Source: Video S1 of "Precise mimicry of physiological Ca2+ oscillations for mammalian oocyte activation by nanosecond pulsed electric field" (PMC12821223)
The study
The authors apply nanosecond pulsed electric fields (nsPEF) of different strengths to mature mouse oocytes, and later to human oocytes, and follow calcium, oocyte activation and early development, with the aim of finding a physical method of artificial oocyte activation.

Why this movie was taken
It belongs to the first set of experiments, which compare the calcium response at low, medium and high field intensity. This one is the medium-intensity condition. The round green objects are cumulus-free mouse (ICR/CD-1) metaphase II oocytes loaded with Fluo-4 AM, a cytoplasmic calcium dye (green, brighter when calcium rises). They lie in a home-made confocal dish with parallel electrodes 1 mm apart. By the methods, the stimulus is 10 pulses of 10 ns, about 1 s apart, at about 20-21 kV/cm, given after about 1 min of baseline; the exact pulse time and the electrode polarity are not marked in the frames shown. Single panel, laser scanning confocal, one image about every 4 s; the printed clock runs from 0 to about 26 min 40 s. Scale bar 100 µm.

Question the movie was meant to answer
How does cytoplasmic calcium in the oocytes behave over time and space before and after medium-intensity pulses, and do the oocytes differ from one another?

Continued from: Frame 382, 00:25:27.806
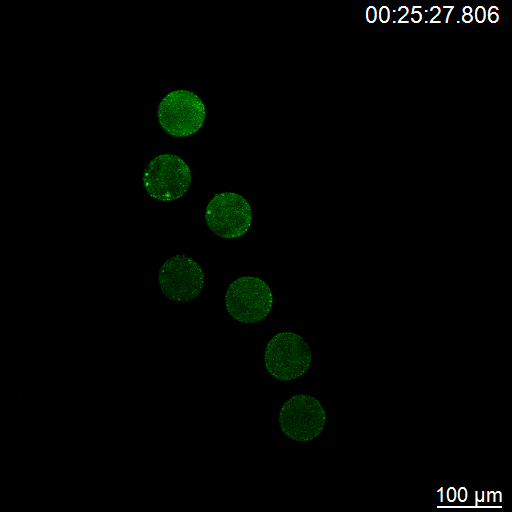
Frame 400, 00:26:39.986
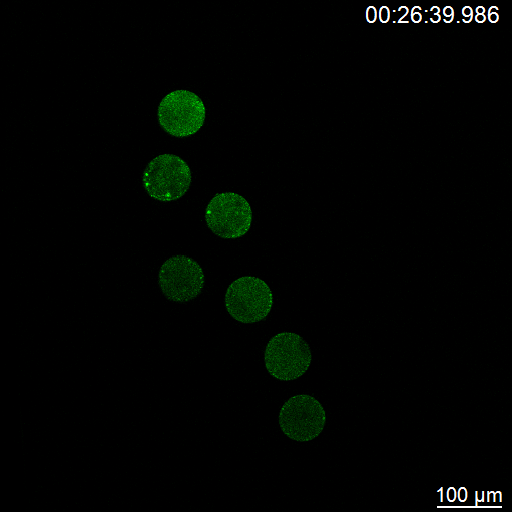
The oocytes end the movie between transients, with the fourth and sixth already ramping slowly toward their next ones. Over these 72 s the fourth creeps from about 1.33 to 1.42 times baseline and the sixth from about 1.20 to 1.26, the same slow rise that preceded their earlier upstrokes. Neither is overdue: crests about 4.4 minutes apart in the fourth and 5.7 in the sixth would next fall after the recording stops. The other five stay level.

Over the whole movie, all seven oocytes answered together and on one flank at about 1:20 and again at about 3:05, probably through local membrane or ER permeabilization, with the second event fitting another, unmarked pulse train. After that they diverged. The second took one large load that drained over about ten minutes, the fourth and sixth kept oscillating, the fifth and seventh made rises that died away, and the first and third stayed on modest plateaus. No cell returned fully to its starting level.

The oscillations look like regenerative ER release, but none climbed as abruptly as a sperm-driven spike. All seven remain round and intact; an unpulsed control and longer follow-up are needed to judge the rhythm's cause and any activation.

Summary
A metaphase II mouse oocyte keeps cytosolic calcium low by pumping, while sperm normally trigger repeated IP3-receptor spikes that restart meiosis. Here, all seven oocytes stayed at baseline until about 1:16, then together raised calcium on the same flank at 1:20 to 1:24, probably through locally permeabilized plasma membrane or ER. Six fell back to a low shelf by about 2:12. At about 3:05 all seven rose again together, strongest on the same flank, which fits a second, unmarked pulse train.

The cells then diverged. The second climbed to about 2.8 times baseline at 4:49 and drained over about ten minutes to a plateau near 1.5. The fourth made five large whole-cell transients (peaks of 2.3 to 2.5) near 4:33, 10:10, 14:46, 19:11 and 23:36. The sixth made four (1.7 to 1.9) near 6:29, 11:18, 16:59 and 22:43. Their slow ramps and steepening upstrokes suggest calcium-induced ER release, countered by SERCA, plasma-membrane pumps and mitochondria. Upstrokes still took tens of seconds, against about 1 s for later sperm-driven spikes (PMC5891639). No oocyte lysed or extruded a polar body.

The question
Largely answered for time and space. Calcium was steady before 1:20, rose one-sidedly in every oocyte at 1:20 and 3:05, and evened out over tens of seconds. Differences appeared afterwards: sustained oscillation in the fourth and sixth, shrinking rises in the seventh (4:29, 10:18, 14:38), irregular ones in the fifth (4:25, 9:17, 18:43), one long load in the second, a gentle crest near 6:33 in the first, and a low plateau in the third. None returned fully to baseline. Cause remains uncertain: the pulses are unmarked, the baseline is shorter than one cycle, and no unpulsed control is available.

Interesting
1. The second oocyte, with the largest early rise, never oscillates, whereas the sixth, with the smallest at 1:24, does. Strong permeabilization may empty stores or disrupt cycling. Confidence is low with seven cells. Record longer baselines and unpulsed controls, block IP3 receptors or remove external calcium, and measure store content with an ER calcium sensor.

2. The large transients followed the second shared rise, not the first. Repeated stimulation may load the cell past a release threshold. The timing is clear, but a delayed effect of the first is possible. Compare one and two marked pulse trains.

3. The second ends with fewer, larger, brighter cortical puncta, partly on the flank where calcium first rose, and the third gains a bright one there while its central spot and one dark patch fade. Membrane repair, vesicle fusion, dye clustering or a slow roll could explain this. The change is clear, its cause a guess. Use membrane, lysosome and cortical-granule markers in z-stacks.

